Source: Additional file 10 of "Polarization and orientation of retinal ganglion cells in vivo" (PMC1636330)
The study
The authors use 4D confocal microscopy in live zebrafish embryos to follow how RGCs become polarized and where their axons emerge, and use mutants and cell transplants to test the role of the surrounding tissue.

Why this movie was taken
It is part of the transplant experiments (label "Trans. nok-Wt"). Blastomeres from nagie oko (nok) mutant donors carrying ath5:gap-gfp were put into an unlabeled wild-type host. Green is membrane-targeted GFP driven by the ath5 promoter, so only donor cells of the RGC lineage show green. All donor cells also carry red dextran-rhodamine, shown only in a rotating 3D reconstruction inserted at clock reading 16:49. Dotted lines with "Basal" and "Apical" mark the two sides of the retina; the arrowhead marks the donor cell to follow, on the apical side. Recording starts at 32 h after fertilization; in this study stacks were usually taken every 5 to 10 min for about 20 to 24 h. The printed clock (h:min:s) does not start at zero and reads 09:38 in the first frame and 08:45 in the last, so it may pass through 24 h. Scale bar 25 µm.

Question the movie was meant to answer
What does a nok mutant cell on the apical side do in a wild-type environment, and does it form neurites, of what length and direction?

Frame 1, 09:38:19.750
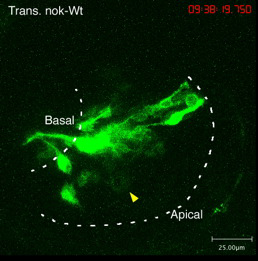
The retina at this stage is a polarized neuroepithelium, and its first neurons, the RGCs, are being born. In wild-type retina, a newborn RGC keeps a process toward the basal surface while its soma moves there from the apical side. It withdraws its apical process and extends an axon along the basal surface toward the optic nerve exit. Nok is a Pals1-type scaffold that works with Crumbs at apical junctions; without it the whole epithelium loses its order. Putting nok cells into a wild-type host asks whether misplaced RGCs and axons result from the cell's own defect or from disordered surroundings.

The ath5 reporter shows donor cells at several stages. Near the apical surface, elongated cells still span part of the epithelium, one with a bulging soma and a thin basal process, so mutant cells can take on neuroepithelial shape here. A rounded cell beside them may be near division. Other somata crowd the basal side, where bright processes cross the basal border and converge, probably as axons leaving the eye. Near the arrowhead, the donor cell is only a faint membrane outline, consistent with recent ath5 activation or a position partly out of focus, and it shows no clear neurite yet.

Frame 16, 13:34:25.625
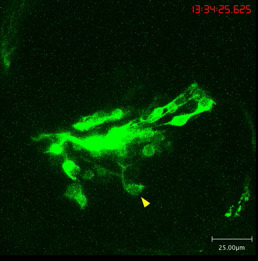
The followed nok cell has polarized, sending a single neurite inward from a soma that stays short of the basal layer. Its ath5 reporter was barely detectable for the first hour or more. A faint stalk appears by about 11:37 and is clear by 12:19. It then curves toward the basal donor cells and now ends in short branches about 15 µm from the soma, like an exploring growth cone. A fainter strand continues basally, though it could belong to another cell. Because GFP rose as the stalk appeared, the neurite may have been a pre-existing basal process that only became visible; the branching tip suggests active growth. Whether it is an axon is not yet clear.

Elsewhere, more donor cells brighten, probably as ath5-driven GFP accumulates. The bulging soma near the apical surface keeps its thin basal process without moving basally. A round profile beside it persists for nearly four hours, so my suggestion of division now looks unlikely.

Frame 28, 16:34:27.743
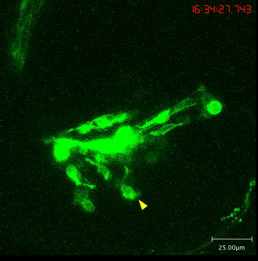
The followed nok cell keeps its short inward neurite and remodels its tip instead of lengthening it. The branched tip simplifies to a single swollen end, and by 16:34 the process reaches about 11 µm. It almost vanishes around 15:35, but a round donor cell beside the clone fades at the same time while the followed soma stays bright. A shift in focal depth therefore explains much of the gap, and full retraction is not shown. From about 14:04 to 15:19 the cell also holds a thin spike, about 5 µm long, on the far side of its soma, so its exploration is not purely inward. The lateral strand I mentioned earlier probably belongs to the neighbouring donor cell, which now shows its own basal process. Another neighbour has put out a short process sideways.

The bulging cell near the apical surface was probably still a progenitor: its soma moves about 20 µm apically and is a bright sphere there by 16:04. This fits interkinetic nuclear migration and mitotic rounding, as known for ath5-expressing progenitors before their last division, but no daughters are visible yet. This mutant cell can thus apparently still reach the apical surface in wild-type tissue.

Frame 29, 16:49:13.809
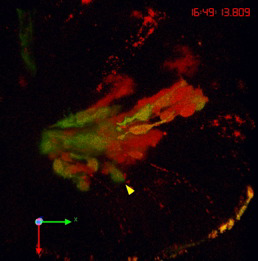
The transplant has made a mixed tissue, in which the followed nok cell sits at the edge of a mutant clone rather than alone. The dextran lineage label, added here in a 3D reconstruction, reveals many donor cells that the ath5 reporter missed. Some have little or no GFP and are probably progenitors that have not activated ath5, or cells of other lineages. The dextran-rich cells form elongated columns toward the apical surface, and one spindle-shaped cell has thin processes at both ends. Mutant cells can therefore keep neuroepithelial shape here, probably helped by unlabelled host neighbours.

The followed cell shows GFP with weaker dextran, and a dextran-positive donor cell or process lies beside it. Its surroundings are therefore not purely wild-type, which matters when crediting the host with its behaviour. Its short neurite is not resolved in this view, so this is not evidence of retraction. Division of the rounded apical cell also remains unproven.

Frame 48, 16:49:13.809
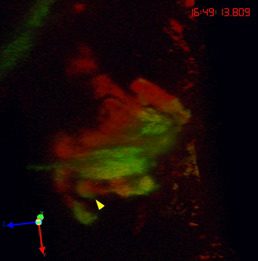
The system has not advanced: the clock is stopped, and the same reconstruction is now seen nearly side-on. The changed outlines reveal depth in the tissue, not cell movement.

The mutant clone is not one solid block. Partway through the turn, the dextran-rich columns and their spindle-shaped neighbours separate from the main ath5-positive mass, with only thin basal processes reaching across the gap. Unlabelled wild-type cells probably fill this space, which would give the mutant cells host contacts to support their elongated shape.

From the ath5-positive mass, a thin GFP-positive process tapers away through the depth of the eye. It is probably a bundle of donor RGC axons heading for the optic nerve exit, although its end and target cannot be seen.

The followed cell still lies close to other donor cells, while a neighbouring GFP-positive cell stands apart. Its own neurite cannot be resolved, partly because detail blurs along the depth axis, so its length and direction remain as judged earlier.

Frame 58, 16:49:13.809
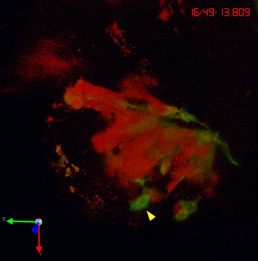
The followed nok cell still has its short neurite: it is the rotating view of one stopped time point that reveals it, not new growth. A thin GFP-positive stalk runs inward from the soma toward the donor clone and ends in a small, flared, branched tip, about one soma length away. This settles what the earlier angles of this reconstruction could not show. It supports a short, inward process with a growth-cone-like ending, though not that it is an axon. A dextran-rich donor cell or process sits right against the soma.

The clone also shows its polarity. Dextran-rich columns run from the apical side and end in GFP-positive cells and processes on the basal side, as expected if ath5-expressing RGCs settle basally while progenitors or other lineages span the epithelium. From that basal edge a thin GFP-positive process curves away, probably the same axon bundle seen side-on. Small dark gaps within the clone may be unlabelled host cells interspersed among the mutant ones.

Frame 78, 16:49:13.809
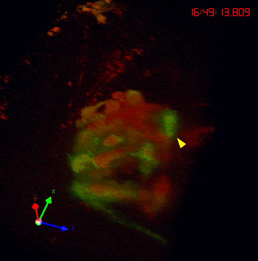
The living cells have not advanced, because the clock is still stopped; the turn to a side-on and then oblique view shows how the mixed tissue is built. The followed nok cell sits at one depth edge of the clone, so it probably meets mutant cells on one side and host cells on the other. Its GFP-positive soma is compact, and its short neurite is hidden from this angle, not withdrawn.

A separate dextran-rich column narrows to a thin process that reaches the main clone, supporting neuroepithelial shape in mutant cells. At its wide end, a rounded cell carries both dextran and GFP. It may be the sphere seen earlier near the apical surface, but no division can be shown here.

Dark, elongated clefts bordered by donor cells probably hold unlabelled host cells. The probable axon bundle runs far through the depth of the eye, unlike the followed cell's neurite, which is about one soma length long at this time.

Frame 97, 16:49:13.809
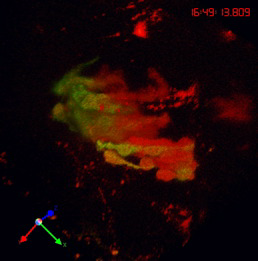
The cells have not advanced at this stopped time point, but the turning view now lays the apicobasal axis of the mutant tissue across the field, so both ends can be seen. GFP collects at the basal end, where the probable axon bundle leaves, and dextran-rich cell bodies reach toward the apical side. This pattern fits ath5 activation in cells settling basally, while GFP-poor donors are probably progenitors or other lineages.

The detached column shows this order most clearly. A teardrop-shaped cell with both labels has its soma toward the basal side and a thin process running apically as far as, and perhaps past, a rounded cell. That shape resembles a newborn RGC that has not yet withdrawn its apical process, though one time point cannot show movement. Rounded donor cells line the apical end, one with both labels, as expected if nok cells can dock there among wild-type neighbours. The wide gap beside the column probably holds unlabelled host cells.

The followed cell turns out of identifiable view, so its neurite cannot be reassessed.

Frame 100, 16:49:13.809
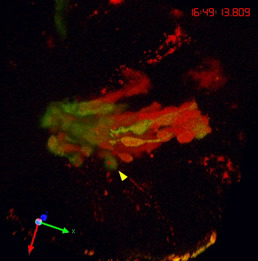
The cells are still held at the same time point, but the turning view brings the followed nok cell back out at the edge of the clone. Its GFP-positive soma is rounded, with little diffuse dextran. A compact oval body rich in dextran seems to touch it, but as the tissue turns the two slide apart. The oval is a separate donor cell at the clone's edge, more than 10 µm away, and not the donor body seen against the soma earlier. The followed cell's neurite remains unresolved where it would meet the clone.

The teardrop-shaped mutant cell now looks bipolar: a short process extends basally, and its thin apical process passes alongside the rounded cell. A brighter GFP-positive neighbour also has an irregular basal process and seems to continue apically. Both shapes fit neuroepithelial cells or newborn RGCs still attached apically, so loss of Nok does not prevent apicobasal elongation here. The gap between column and main mass closes only because they now overlap in projection.

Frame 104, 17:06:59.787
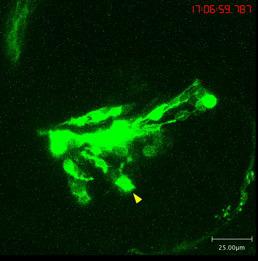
The followed nok cell keeps its soma in place and a short inward neurite, now that the time-lapse has resumed about 18 minutes after the reconstruction. The neurite is thin and kinked, with small swellings and a gap that may be a stretch out of focus. It reaches about 11-12 µm toward the clone, much as at 16:34. The cell has therefore not gained a long axon over this interval. All donor cells look brighter than at 16:34 and a round cell lost from view has returned, so imaging depth or sensitivity changed and the brighter soma need not mean more ath5 activity. The neighbouring donor cells also hold short processes, one basal and one sideways.

The rounded mutant cell is still a single sphere at the apical surface, an hour after it was first seen there. Mitosis in control retinal progenitors takes about 30 minutes (PMC3814721), so this cell may be delayed in division, or rounded for another reason such as stress. Its fainter round neighbours cannot be identified as daughters. One bipolar donor cell beside it still sends a thin process apically; a second process can be followed only to a dim oval cell short of the apical surface, so its attachment is uncertain.

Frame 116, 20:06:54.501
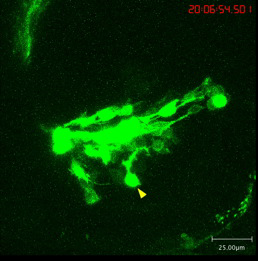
The followed nok cell has moved from stop-start remodelling to net neurite growth. Its process becomes continuous and thicker, flares into a complex, many-branched tip by 19:36, and now measures about 25 µm along its bends, about twice its earlier length. The shaft probably gains membrane and microtubules behind an actin-driven growth cone. The growth does not carry it basally: the process starts inward, bends around a dim round profile about 9 µm wide, probably a weakly labelled neighbour, and runs along the clone's edge until its tip lies slightly farther from the marked basal border than its base. Contact with those cells may steer it. At 19:21 a branched spike about 10 µm long also appears on the opposite side of the soma, and it is gone within half an hour. The soma stays put relative to its neighbours, as the tissue drifts together. This growth does not make the process an axon.

The neighbouring donor cell keeps remodelling its sideways process, which branches and later appears as a fine filament pointing toward the followed cell.

The apical sphere is still undivided after about four hours, so ordinary mitosis is now unlikely. Mitotic arrest or a stressed, rounded cell fits better. One bipolar neighbour keeps its apical process, while another's ends beside a dim oval cell, roughly 10 µm short of the apical group.

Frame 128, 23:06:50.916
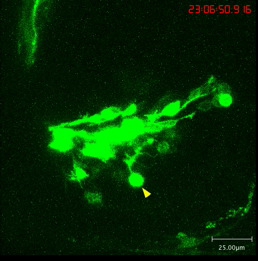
The followed nok cell extends its neurite a little further and then remodels it without lasting gain. The process reaches nearly 30 µm along its bends at about 21:07, running sideways along the clone. The proximal shaft thickens, the sideways tip fades, and the shaft forks by about 22:20. By 23:06 it is a thin, beaded, branched process again, about 25 µm along its bends including a faint distal filament, and short of the basal surface. A filament about 8 µm long also points from the soma toward the apical surface at 20:22 and is gone 15 minutes later. The soma has rounded up and its neurite base has narrowed, perhaps as membrane and cytoplasm shift between them. Without a stable, extending shaft, the cell still does not behave like a growing axon.

The neighbouring donor cell soon loses the filament that pointed at the followed cell. It then sends out sideways processes that shrink to short spikes, and separates from the fainter cell beside it.

Of the bipolar neighbours, one remains extended apically. The other's shorter process develops a small forked tip but keeps about the same reach over these three hours, so withdrawal is not seen here. The apical sphere is still undivided after seven hours.

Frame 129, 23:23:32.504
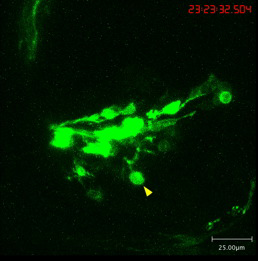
The followed nok cell keeps its neurite at about the same reach over these 17 minutes, with only its fine branches changing. All donor cells look dimmer together, so the imaging has probably changed rather than GFP being lost, and the thinner shaft need not mean retraction. With less glare, the neurite resolves as a slender, kinked, beaded process with a short side branch near the soma and at least two fine distal branches, one visible earlier only as a faint filament. It still bends along the clone short of the basal surface, about 25 µm along its path, so it remains a branching, exploratory process rather than an advancing axon.

The neighbouring donor cell shows a compact soma with fine spikes in several directions, so it lacks one dominant process.

The apical sphere now shows a continuous membrane ring without a furrow, so it is a single, apparently intact cell. The shortened apical process holds its length, though its tip no longer looks forked.

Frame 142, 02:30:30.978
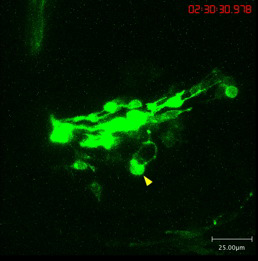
The followed nok cell bends its neurite back on itself, perhaps around an obstacle, instead of extending outward. One distal branch hooks back toward the soma by 23:53, nearly closes a loop by 00:45 and appears to touch the soma by 02:00. By 02:30 the original shaft has faded to a trace and this curved branch is the main link, although overlap in depth could mimic contact. The space enclosed is about 12 µm across, so the branches may wrap a cell body, perhaps the dim round one the process bent around earlier. A short stalk with a swollen tip still points toward the clone. Along its bends the process reaches about 30 µm, but its farthest point stays only about 15-19 µm from its base, so new length goes into the loop and not into axon-like advance. The soma only drifts with the tissue.

The neighbouring donor cell loses most of its spikes, extends a transient sideways filament, then keeps short processes. The shortened apical process loses a few more micrometres and ends in a bulb, supporting slow apical withdrawal. The apical sphere remains single after more than ten hours, which argues further against normal mitosis.

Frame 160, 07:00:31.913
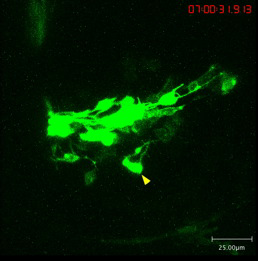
The followed nok cell is still rearranging its neurite without lengthening it. The original shaft brightens again, so both arms of the loop are visible by about 03:00 and distinct by 04:00. The loop narrows to about 5 µm, which weakens my idea that it encloses a cell body, unless that cell moved or changed shape. At 06:00 a thin spike about 8 µm long appears briefly on the outer side of the soma, away from the loop. By 07:00 one arm carries a swelling, perhaps membrane gathered from a retracting branch, and a fine filament points past the clone's edge. The loop reaches about 14 µm, or about 20 µm with the filament, while the soma becomes lobed and then elongated, so the cell remains active without sending out a long axon.

The neighbouring donor cell grows a beaded sideways process, shortens it and extends it again, with branches on its opposite side.

The apical sphere stays round until about 05:00, after roughly 13 hours. By 05:30 it has flattened, with membrane signal gathered on one side, and it then becomes angular and patchy. Delayed division, degeneration or renewed spreading could explain this; no separate daughters are visible.

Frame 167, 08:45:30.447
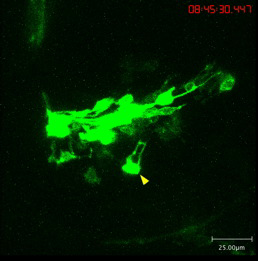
The followed nok cell ends the recording, about 23 hours on, with a short looped neurite and no long axon. The swelling on one arm moves about 5-6 µm back to the soma and merges with it by 07:30, consistent with retrograde return of membrane and cytoplasm, perhaps from a retracting branch. Both arms remain, joined at their tips by a short bridge, while fine filaments from the tip and from the outer side of the soma come and go. The loop points away from the apical surface and reaches about 14 µm; contact in depth is unproven. This cell can therefore make neurites here but does not sustain axon-like growth, perhaps because it never reaches basal cues. Wild-type RGCs placed in a laminin-poor retina likewise put out many short neurites before an axon forms (PMC3087191). One cell beside mutant neighbours cannot separate its own defect from its position.

The neighbouring donor cell's sideways process thins, leaving a small crossbar at its end.

The formerly spherical apical cell is now angular, with a membrane outline around a darker interior and a brief spike at 08:15. That fits renewed spreading better than degeneration; no daughters are visible. Its bipolar neighbour still reaches apically, though another short process nearby has drawn in.

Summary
In the developing retina, newborn RGCs normally settle basally and send axons toward the optic nerve exit. Here nok mutant cells do much of this within wild-type tissue. Through about 23 hours (clock 09:38 to 08:45 next day), most ath5-positive donor cells lie basally, with a probable axon bundle leaving the clone. Dextran-rich and bipolar cells span toward the apical side (16:49), so Nok loss does not prevent elongation here.

The followed cell, short of the basal layer, becomes clearly GFP-positive by 12:19 with an inward neurite. This branches (13:34), fades from view around 15:35, at least partly through a focus shift, then doubles to about 25 µm by 20:06. It forks by about 22:20, and a distal branch curls back until its branches nearly close a loop at 00:45. The neurite ends about 14 µm long, its soma never joining the basal layer. The neighbouring donor cell also makes only short, changing processes. Branches are therefore continually exchanged without a sustained axon.

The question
The movie answers partly. The followed nok cell does form neurites in a wild-type host: first one inward process (12:19-13:34), then several branches. They reach about 30 µm along their bends (21:07, 23:53-01:00), but no more than about 20 µm straight from the soma. Direction changes with time. At 13:34 the tip lies about 9 µm nearer the marked basal border than its base; from 18:36 the process runs sideways along the clone, and by 21:07 its tip is about 12 µm farther from that border than its base. Thin spikes of 5-10 µm also appear briefly on the opposite side of the soma (14:04-15:19, 19:21, 20:22, 06:00). None becomes a long axon or visibly reaches the basal surface, so the cell shows an early inward bias but no steady basal course. In other work, wild-type RGCs lacking laminin contact also explore with short neurites first (PMC3087191), and misplaced RGCs branch close to the soma as dendrites (PMC2988773). Lack of basal contact could therefore be enough, but that is untested here. The reconstruction (16:49) shows donor cells beside the followed cell, so its surroundings are mixed. It is one cell without axon, dendrite or cell-type markers, and faint processes could leave focus.

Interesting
1. The followed cell's neurite nearly closes a loop from 00:45 and persists as two joined arms at 08:45. The arms may wrap a cell body, such as the dim round profile the process bent around at about 20:00, or touch each other. The shape is clear, but contact is uncertain. A host membrane label in a second colour, imaged at higher depth resolution, would separate these.

2. A mutant progenitor-like cell rounds at the apical surface by 16:04, stays round for about 13 hours, then flattens and becomes angular from about 05:15, still single at the end. Control retinal mitoses take about 30 minutes (PMC3814721). Mitotic arrest, stress or a postmitotic rounded cell could explain this. I am confident it lasts, not why. Labelled histone, phospho-histone H3 and a caspase reporter would test this, with wild-type donors as controls.

3. One bipolar cell's apical process already ends short of the apical cells by about 18:00, holds its length until about 23:06, then shortens by several micrometres and ends in a bulb at 02:30, while its neighbour's persists. Different maturation or host contacts could set the timing. My confidence is moderate because the processes overlap. Sparse labelling with a junction marker would show whether detachment comes first.

